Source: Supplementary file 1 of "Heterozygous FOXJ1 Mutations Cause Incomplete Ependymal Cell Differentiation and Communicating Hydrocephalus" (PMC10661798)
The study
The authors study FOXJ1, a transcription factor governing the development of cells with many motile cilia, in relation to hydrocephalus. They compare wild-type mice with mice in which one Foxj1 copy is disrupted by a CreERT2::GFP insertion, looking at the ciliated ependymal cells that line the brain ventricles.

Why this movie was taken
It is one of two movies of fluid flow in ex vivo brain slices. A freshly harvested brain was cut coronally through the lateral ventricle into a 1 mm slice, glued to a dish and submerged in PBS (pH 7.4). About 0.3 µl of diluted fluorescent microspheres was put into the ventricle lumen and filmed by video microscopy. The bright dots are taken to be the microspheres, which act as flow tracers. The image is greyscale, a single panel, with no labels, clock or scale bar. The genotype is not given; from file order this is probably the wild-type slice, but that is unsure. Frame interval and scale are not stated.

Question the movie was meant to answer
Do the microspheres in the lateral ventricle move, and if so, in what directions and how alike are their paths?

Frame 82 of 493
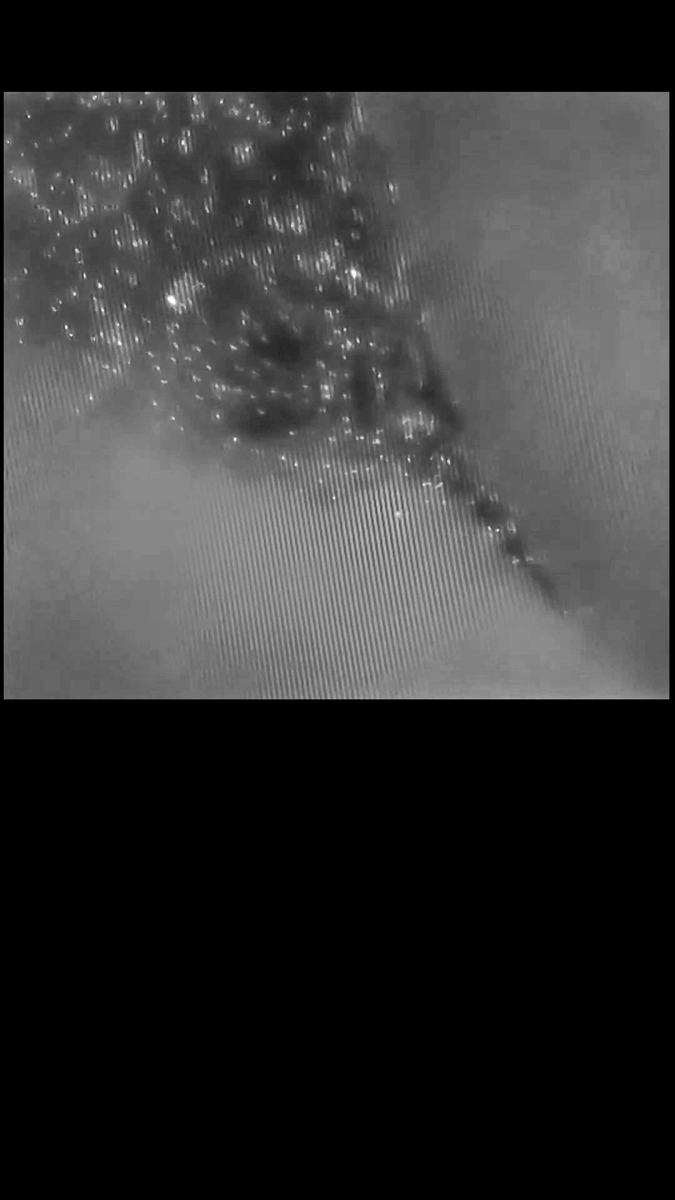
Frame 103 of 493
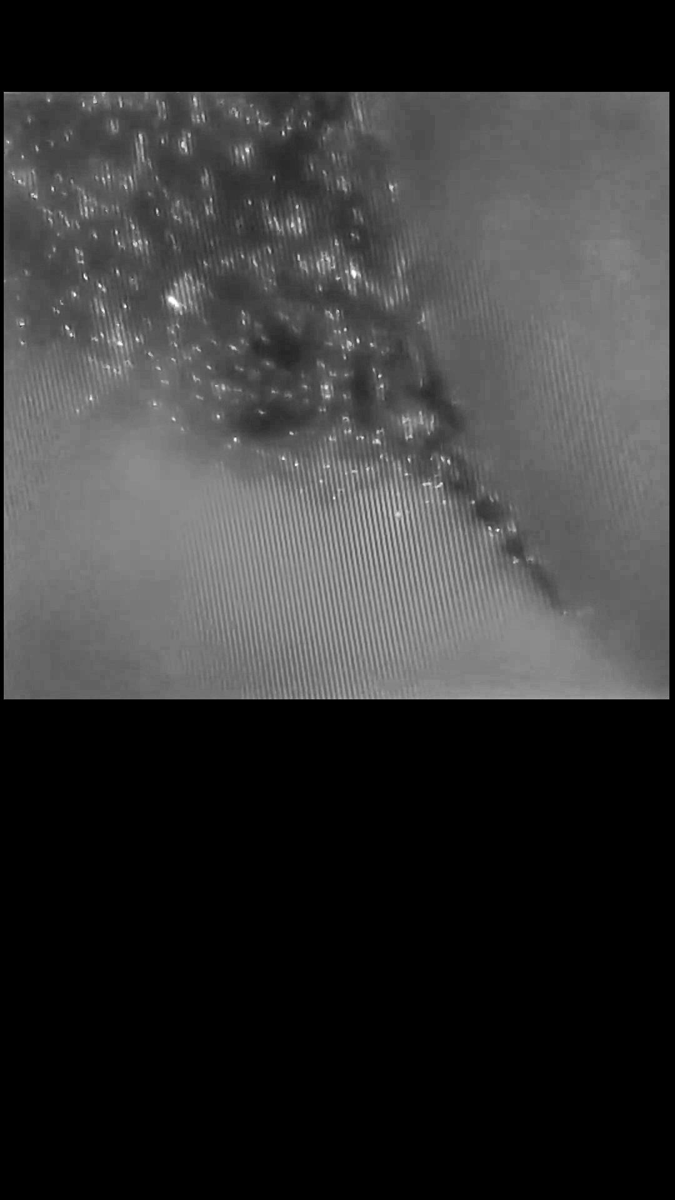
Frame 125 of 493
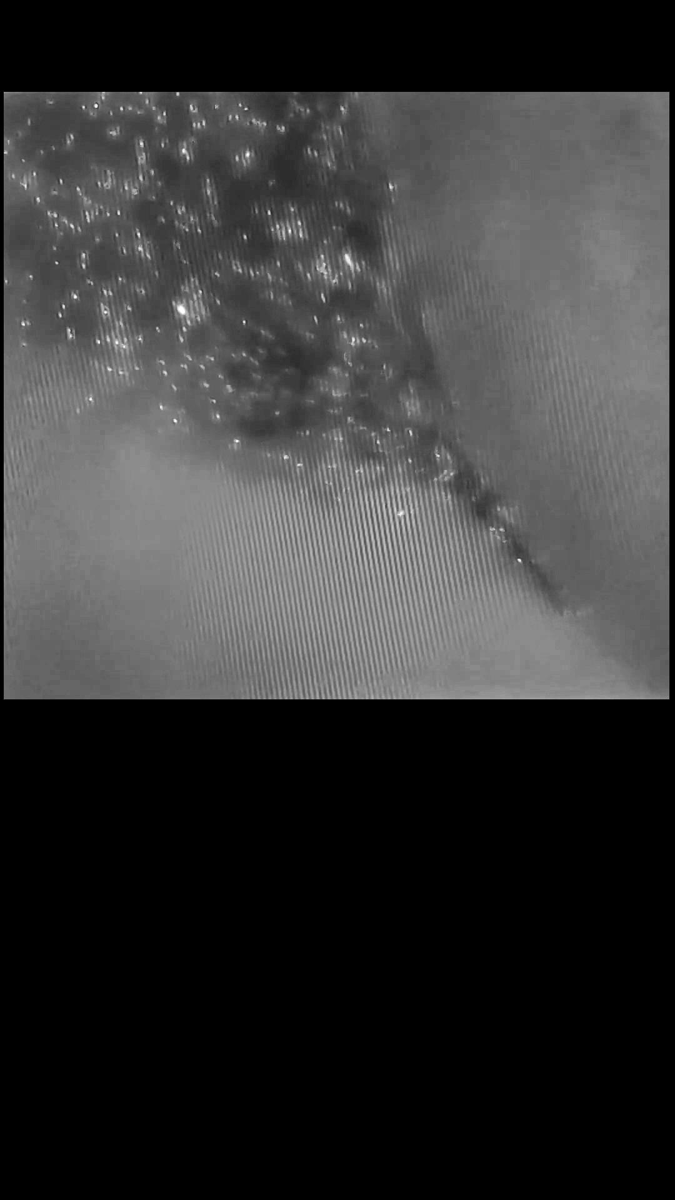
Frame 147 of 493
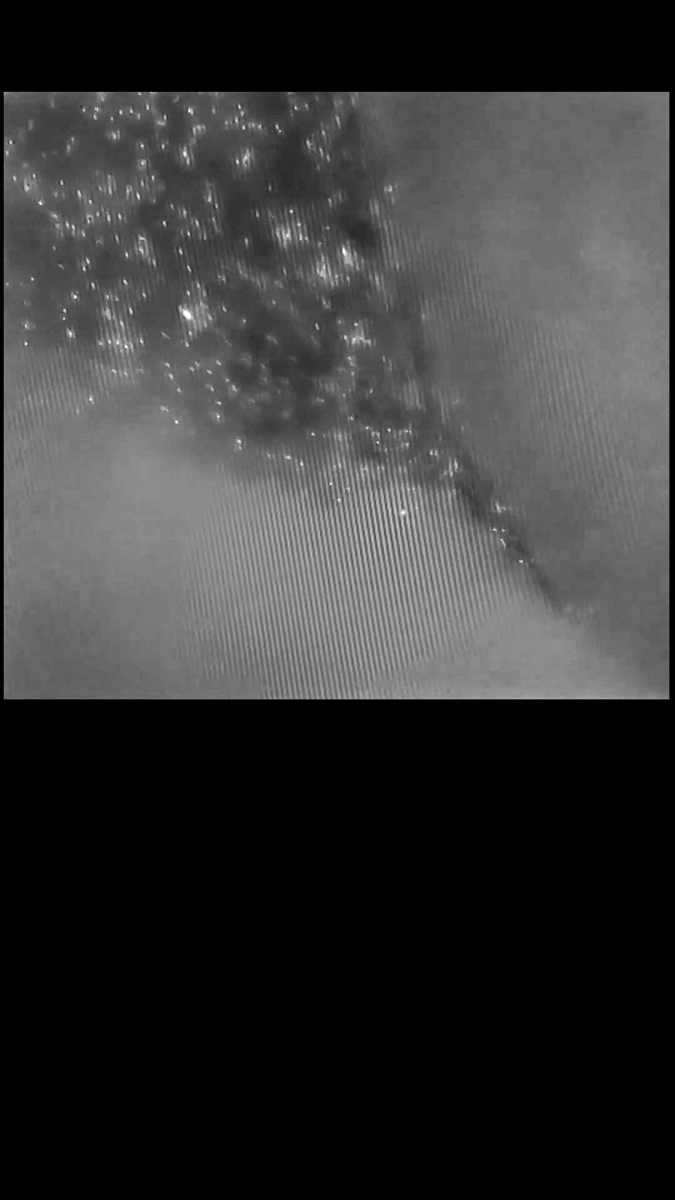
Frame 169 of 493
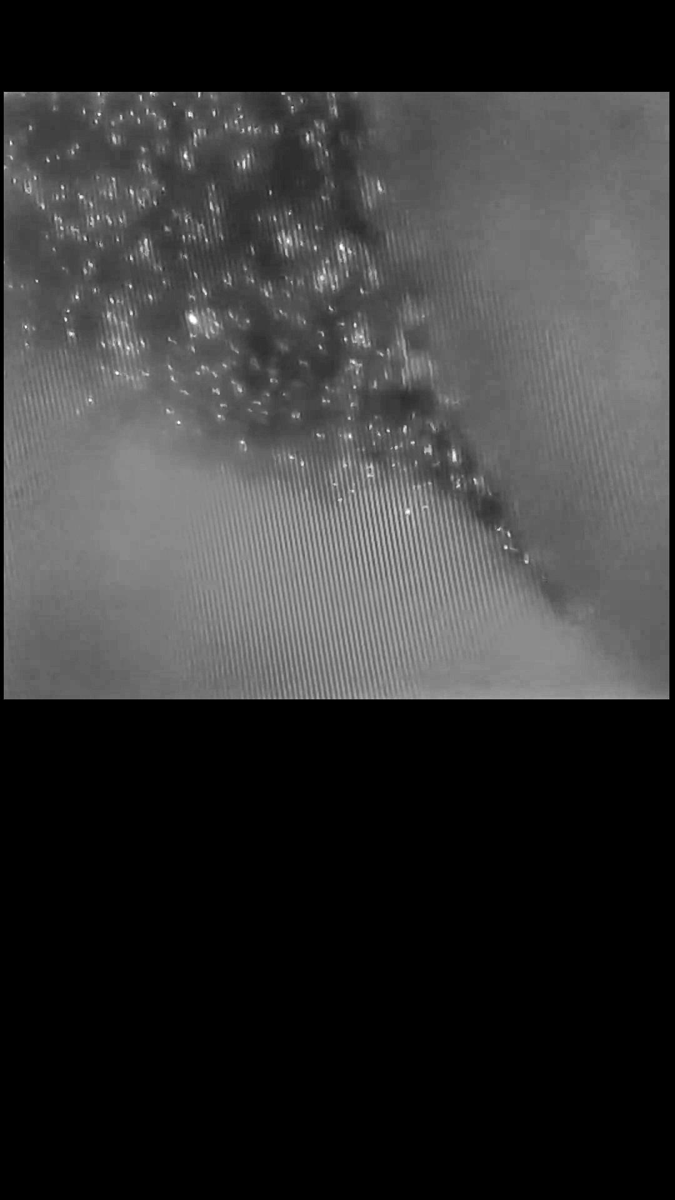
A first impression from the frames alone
Opposing streams with the outflow fastest close to one ependymal wall, which suggests a wall-driven circulation cell. Seen: at every real update, matched mid-lumen beads step toward the slit. The blurred pattern beside one wall shifts away from the slit, typically about twice as far, while spots stuck to the tissue hold still. Known: fluid driven passively over a still wall slows toward that wall, whereas beating ependymal cilia drive fluid at the wall. Inference: the drive probably sits on this wall and the lumen carries the return flow. Thermal convection in an open dish is the main alternative, and neither the cilia nor the genotype is shown.

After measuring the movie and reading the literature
Mutant ventricle shows steady wall-hugging return current
In one brain slice, which matches the one the paper labels Foxj1 heterozygous, beads in the middle drift toward the narrow end of the ventricle while a stream two to three times faster runs back along one wall, an orderly loop rather than turbulence; what drives it was not tested.

What this movie cannot show comes first: no cilia are visible, nothing was stopped, and the last 12 pixels at the wall are unresolved. The cause of the flow is therefore untested. The flow itself is clear, in one slice.

The ventricle here is a wedge narrowing to a slit, and its fluid moves as two opposing streams. The file is a looped recording of about 23 real images, restarting at frame 53, so I compared successive real images only. In three overlapping stretches along the right-hand wall, the near-wall strip moves away from the slit in 20, 21 and 21 of 22 steps, while mid-lumen beads move toward it in 22, 22 and 21 of 22. The return stream peaks at 22-28 pixels per image about 16 pixels from the tissue edge and reaches zero near 80 pixels; mid-lumen flow is at most 9-10. Shuffled images destroy the match, and synthetic flows with the same stripes are read back correctly. Very small windows are noisier, 15-20 of 22, and the doubling test over two steps works only in part.

The profile hints at where the drive sits. Fluid sliding past a passive wall should slow toward it, with a simple jet peaking near 40 pixels. Here the peak lies nearer than 28 pixels in at least 99.7% of resamples, and fits pinned to zero at the edge fail. That favours a wall that drags fluid, most plausibly by cilia. Against it, the fit extrapolates through the unresolved zone, and in-plane inflow exceeds outflow, so a closed cell in this plane is not shown. Convection remains possible.

The paper's other movie, one of one, lacks the effect: its beads go one way, fastest in the middle and slow at both walls. The method does not create wall jets, but that slice also shows no local sign of wall pumping.

Fig. 6b and Supplementary Fig. 2 match this movie, rotated, to the heterozygous slice, and already draw beads turning and streaming back along the wall. The authors call this disorganised, turbulent flow. The measurements show an ordered pattern, alike in both halves of the movie. Speed profile and wall-driven reading were not found in the paper.

The mechanism is known: cilia on one wall of the closed zebrafish central canal give opposing streams, and opposing streams and whirls occur in normal mouse third ventricle. What is left as new is a wall-peaked profile in one Foxj1 heterozygous slice, and the correction from turbulent to ordered. With one movie per genotype, no genotype effect is claimed.

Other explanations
(a) Thermal, evaporation or dish convection past a passive wall (about 22%). For: open dish, no arrest control, and the wild-type slice's centre-fastest profile shows that flow can look passively driven in this preparation; near-wall speed below 12 px is unresolved. Against: jet peak too close to the edge and one-sided.
(b) Drive from a surface at another depth, such as the wall or floor below the plane, seen through a tilted wall (about 10%, can coexist with cilia). For: near-wall beads are blurred and fluxes do not balance in plane.
(c) Stripe, compression or loop artefact (<3%). Against: shuffle null, synthetic control, static tissue, 62 of 66 sign count.
(d) Turbulence, the paper's word (<2%). Against: same profile in both halves; very low Reynolds number (established knowledge). Step speeds do vary, so it is a persistent rather than perfectly constant flow.

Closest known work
Nearest: PMC6989091 (opened, passages), zebrafish central canal, cilia on the ventral wall only and closed geometry give opposing streams with zero net flow and a measured profile. Same mechanism; differs in species, organ, no heterozygote, and its flux balances whereas this one does not in plane. PMC5510807 (opened, passages): bead speed over ciliated nasal edges is parabolic with height and is extrapolated to the cilia wall; same logic, other tissue. PMC7017332 (opened, passages): mouse third-ventricle explants with directly opposing near-wall streams, whirls and oppositely beating cilia; normal tissue. PMC11870595 (opened, passages): lateral-ventricle microflows in differing directions, turbulent areas in nNOS knockouts; no wall-distance profile in the passages read. PMC3973363 (Siyahhan): could not be opened. PMC10661798: the source. Left as new: a wall-peaked speed profile in one Foxj1 heterozygous slice, and the ordered rather than turbulent reading.

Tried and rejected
Frame-to-frame analysis (about 22 near-duplicates per real image). Measuring across frame 53 (loop seam). Small-window single-step tracking at the wall (15-20 of 22, too noisy), replaced by a wider wall-aligned strip (20-21 of 22). Reading the drop in the innermost 12 px either as a no-slip layer or as proof of cilia (unresolved). Lag-2 as full confirmation (works only in part). Mass balance as support (fails in plane). First load of the second movie ran out of memory and was redone on a crop. Eight literature searches found no such profile in Foxj1 heterozygotes.

